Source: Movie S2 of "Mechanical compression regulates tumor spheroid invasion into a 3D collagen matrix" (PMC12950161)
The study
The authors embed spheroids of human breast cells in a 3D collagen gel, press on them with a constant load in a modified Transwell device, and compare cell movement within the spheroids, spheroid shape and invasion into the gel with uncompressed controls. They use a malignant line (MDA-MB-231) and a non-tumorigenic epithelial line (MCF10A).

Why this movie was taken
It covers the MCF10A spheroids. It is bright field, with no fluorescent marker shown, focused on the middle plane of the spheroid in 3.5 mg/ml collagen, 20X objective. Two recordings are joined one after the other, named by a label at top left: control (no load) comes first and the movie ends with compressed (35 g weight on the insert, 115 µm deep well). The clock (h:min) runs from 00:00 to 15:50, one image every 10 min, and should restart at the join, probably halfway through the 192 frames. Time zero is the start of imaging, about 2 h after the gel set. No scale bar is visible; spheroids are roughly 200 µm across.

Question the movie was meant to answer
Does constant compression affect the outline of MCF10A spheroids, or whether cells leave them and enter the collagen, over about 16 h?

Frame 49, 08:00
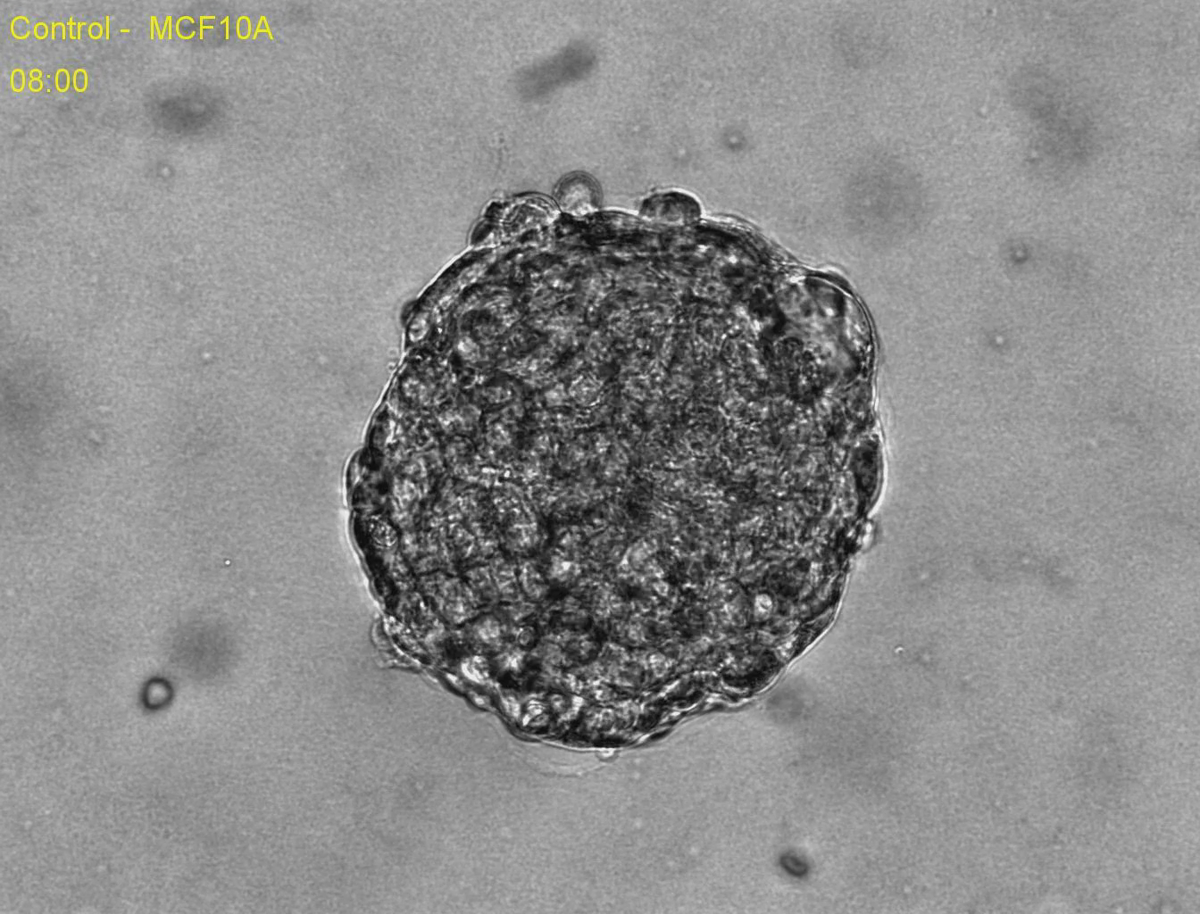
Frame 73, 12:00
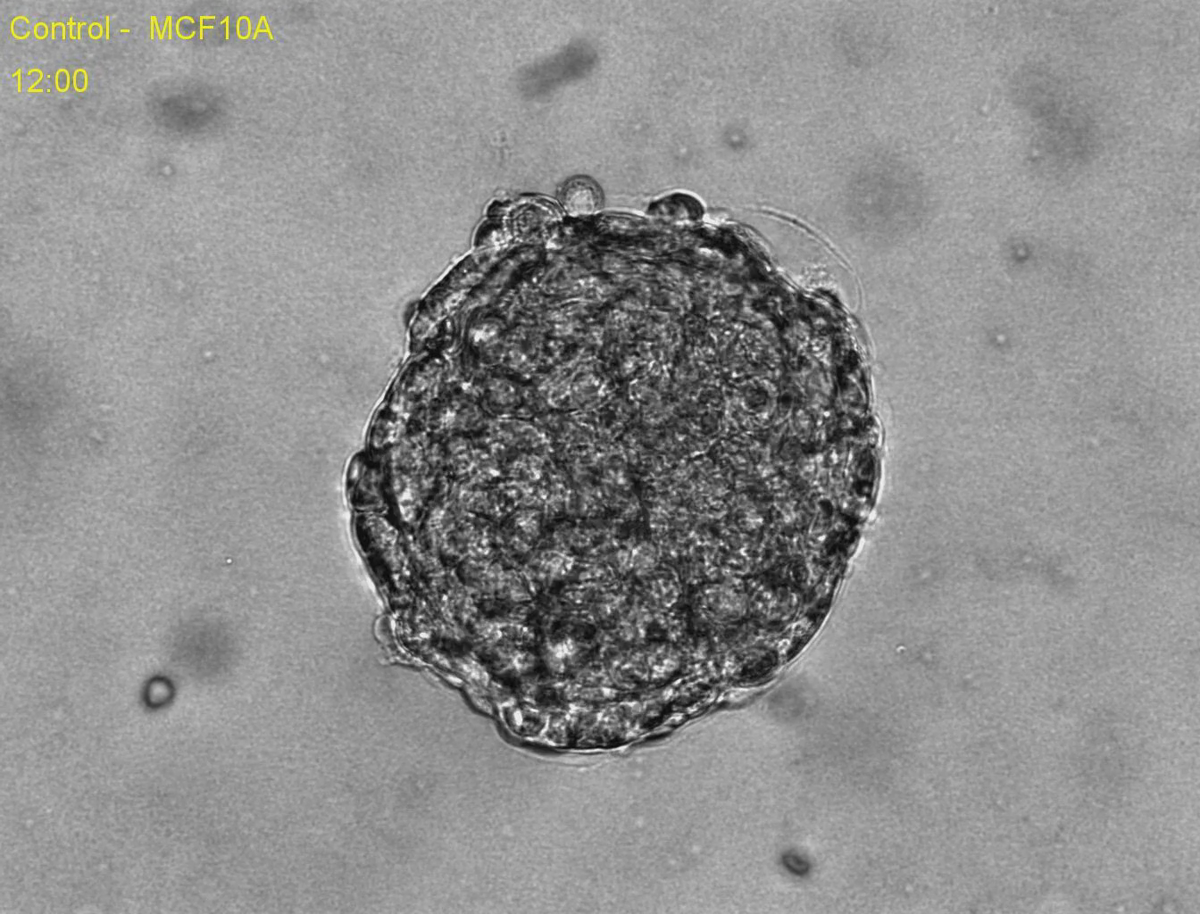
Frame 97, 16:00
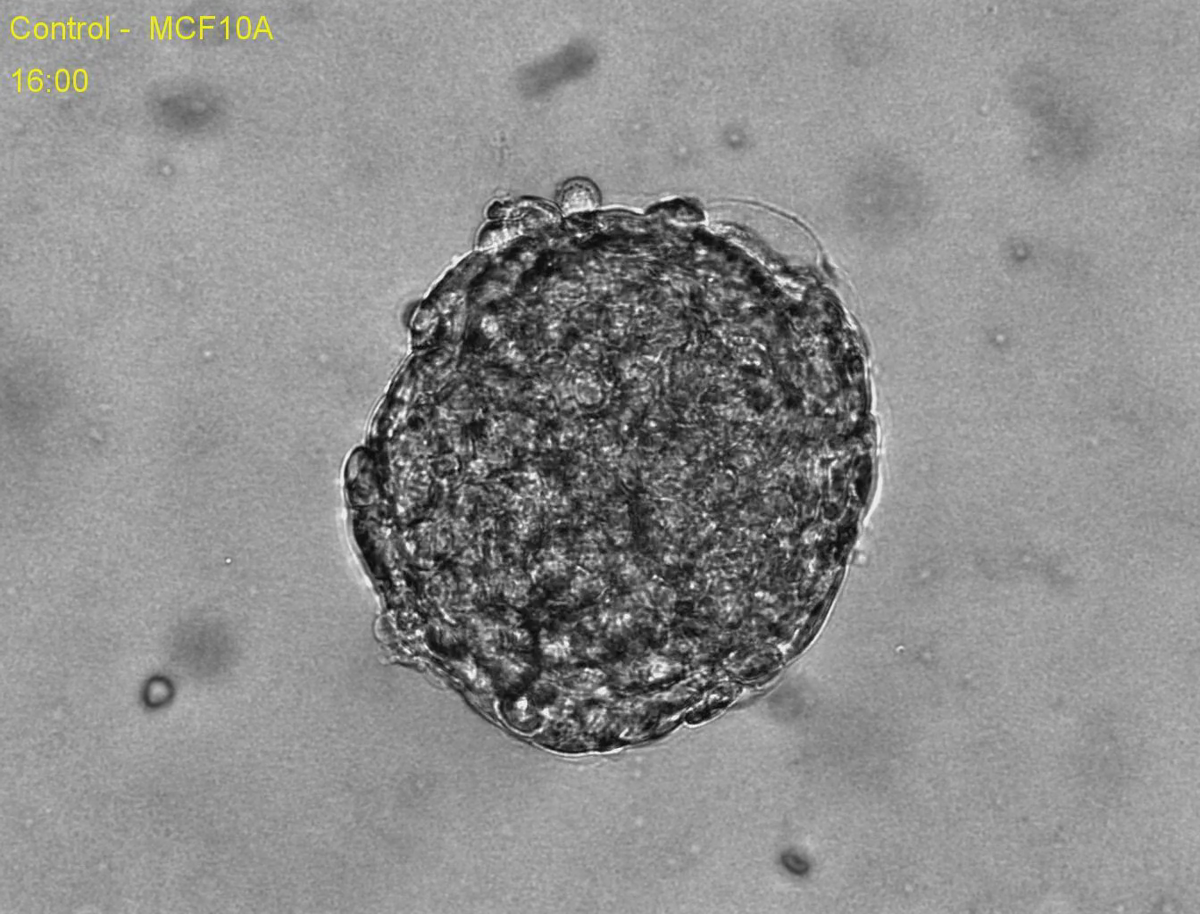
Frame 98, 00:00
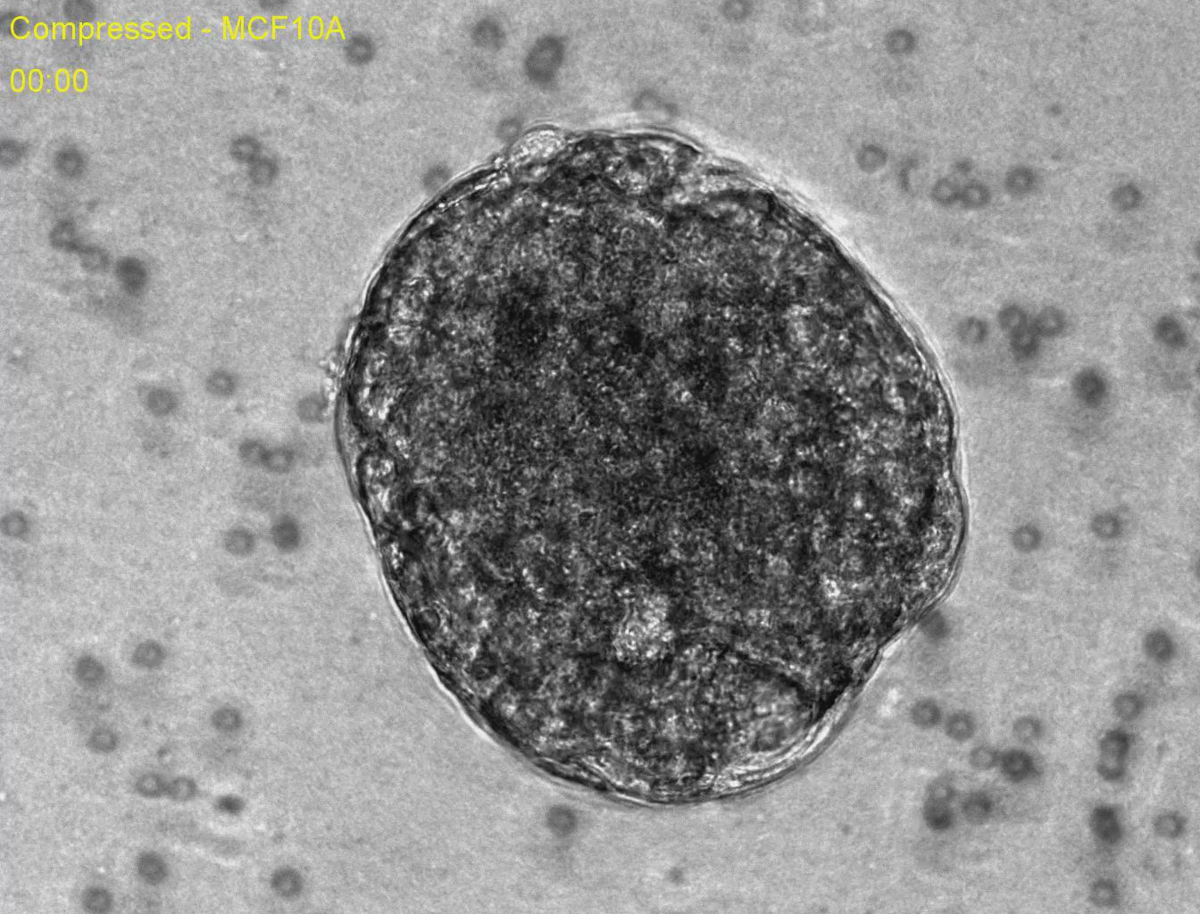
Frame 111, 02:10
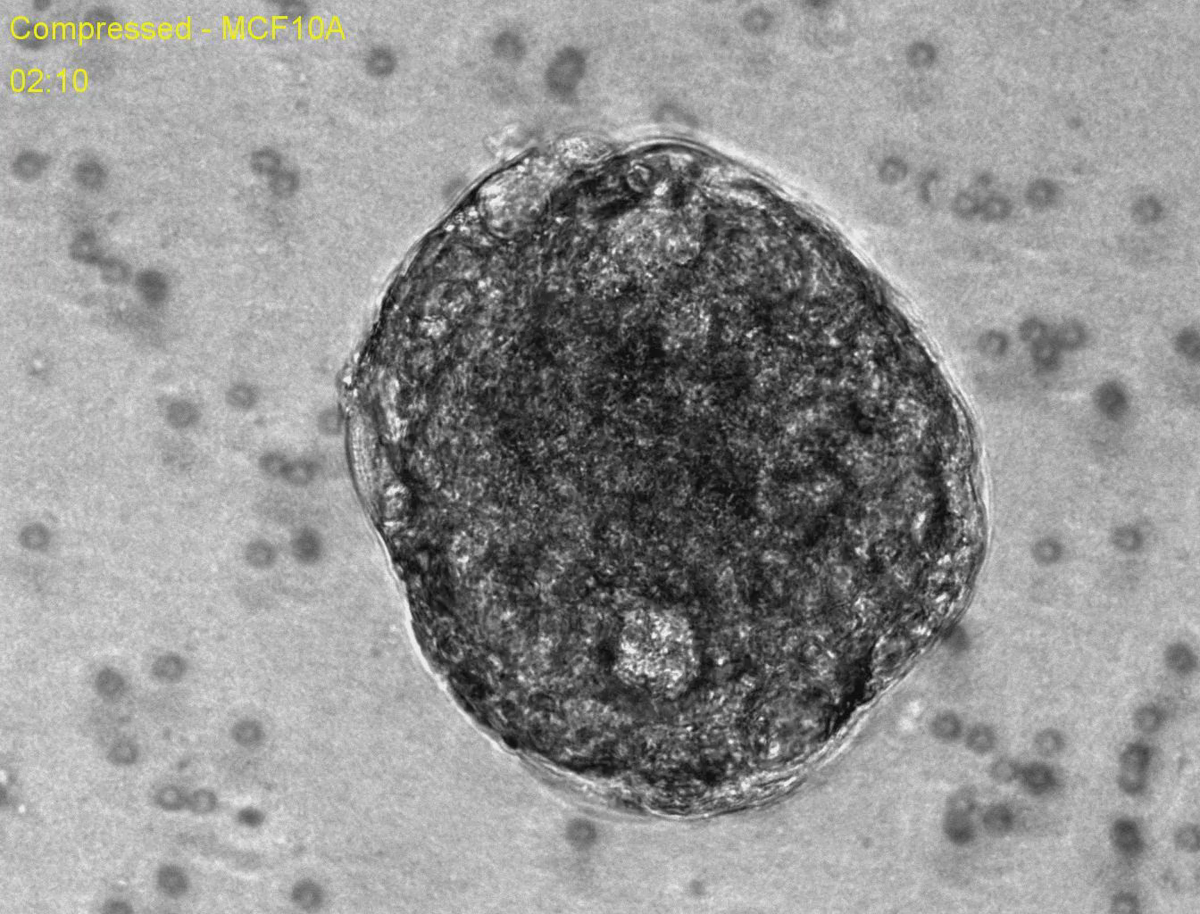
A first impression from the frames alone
Cells appear to bridge the gap with fine projections before the layer is pulled back. Seen: spiky projections enter the gap from about 12:40, some lines span it by about 13:10 and persist at 14:30; the arc's lower end then returns to the rim between about 14:40 and 15:10, beginning where lines spanned. Inference: non-invasive cells may use filopodia-like processes to recapture a detached boundary, a repair behaviour separate from invasion. The lag of about 1.5 h suggests adhesion or tension must build first.

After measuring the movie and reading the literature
Breast cells tug back a detached gel edge
At two gaps on one clump of normal-type breast cells, cell material reached into the gap between clump and gel, and the gel edge then moved inward locally within about 10-30 minutes, partly closing the gap.

No label or cutting test exists here, so the cause stays inferred. What is seen comes from two gaps on one unloaded MCF10A spheroid.

At the upper right, a clear cavity vanishes between frames 58 and 59. The rim sinks in and a thin arc is thrown outward, leaving a pocket about 15 µm deep. The arc could be the gel wall, a matrix film or a thin cell layer. Movie S5 seems to be the fluorescence of this same spheroid, and no labelled cell enters the gap.

The first reader's order of events holds. Granular material bubbles at the rim, spikes appear at frame 77, and lines reach the arc by 80-83. The arc then dents inward by up to 2.6 px (0.9 µm) at 55° while moving outward by 2.1 px at 75°. Gel about 16 µm beyond the arc is drawn in by about 0.35 px in that sector and not at 80°. Before the lines it was still, and sixty distant patches gave -0.04 ± 0.04 px. A pocket merely draining evenly should not do this. From frame 90 the lower end closes toward an advancing dark cell body.

Two parts of the claim need changing. Closure is partial: the upper pocket stays open, and a faint trace of the old edge remains, so some of the return may be a peeled film or a new cell edge. There is also no 1.5 h wait before pulling: the dent begins within about 30 min of contact.

The second gap, at the bottom, stays stable for about 5.5 h. A dark protrusion enters at frames 50-51, and the floor moves inward within 10-30 min, first beneath it, with gel beyond drawn in too. Fine lines are not resolved there.

Against a general rule, neither of two gaps in the compressed spheroid shows lines; one persists and one narrows anyway, though the latter may be an internal cavity. The malignant movie S1 shows no such gap in the frames sampled.

The paper describes none of this: all four figures, the text and the supplement were checked. The nearest opened work shows MCF10A acini pushing and pulling substrate with filopodia. The machinery is known; its use on a fluid-lifted interface is what is left as new. I put cell pulling plus spreading at about 75% for these two gaps, and recapture specifically by filopodia-like lines at about 40%. Imaging actin and cutting the lines would decide.

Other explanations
1. Fluid loss or elastic recoil as main cause, 15%. For: the compressed left boundary moved in about 6 px over about f118-135 with no visible lines; the bottom marker ends at its t=0 level (768.2 to 768.5 px). Against: opposite arc motion in adjacent sectors; onset under the protrusion. It may act together with traction: fluid squeezed toward the open upper pocket would also push that part outward.
2. Cell spreading makes a new apparent edge without pulling, about 30% as a contributor at f90-97. For: advancing dark body and surviving trace. Against as sole cause: gel outside moves.
3. Lines are matrix fibrils or retraction fibres under tension, 20%. For: bright field cannot separate them. Against: gap clean at f59-62, spikes grow from the rim. Traction would still be implied.
4. Dying-cell blebs or debris, 10%. For: granular stage f66-76. Against: directed advance and gel displacement.
5. Drift, focus or splice, under 3%. Against: far patches -0.04 ± 0.04 px.

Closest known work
Nearest: PMC8070162 (opened, passages): MCF10A acini extend filopodia through the basement membrane and locally push and pull a soft substrate. Same: MCF10A protrusions pulling on matrix, confined to small sites. Differs: no detached boundary, no gap, no resealing; framed as pre-invasion. Left as new: the setting only, i.e. protrusions entering a fluid-lifted gap before its edge is drawn in.
PMC8394122 (opened, passages): actin microspikes anchor in the basement membrane and convert to contractile stress fibres; possible machinery, no gap closure.
PMC3944432 (opened, passages): TPA-treated MCF10A acini bridge to neighbours and draw together over hours; acinus to acinus, drug-induced.
PMC4684506 (opened, passages): MCF10A basement membrane is a separable elastic shell; bears on what the arc could be.
Search hits only, not opened: PMC4167701, PMC10656516, PMC10605924.

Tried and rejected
Against the reading: left compressed gap narrows without lines; that space is granular and may be an internal cavity rather than a gel gap, so it is not a clean control. The right compressed outer edge stays within a few px after about f140 without lines, even when a nearby cavity collapses at about f163, so cavity collapse does not always lift the edge. The span-window texture score is flat until f94; only the 40-50° band rises, around f80-83, so line timing is by eye. GFP shows no labelled cell entering the gap, so the protruding cell is unlabelled or too dim.
Method failures: first kymographs stopped short of the arc, redone. Arc tracking at 15-30° and at 80-90° before f78 hops and was not used. First gel patches at r164 may include the arc halo and the method under-read at 45° (-0.30 for about -0.71 expected); replaced by larger patches farther out with a null. Bottom-floor registration gave isolated wrong-sign values (+4.9, +1.25 px), discarded. The rim-shift test was too noisy. A second right-gap line profile was uninformative.
Rejected: the 1.5 h wait before pulling, and full closure of the layer.

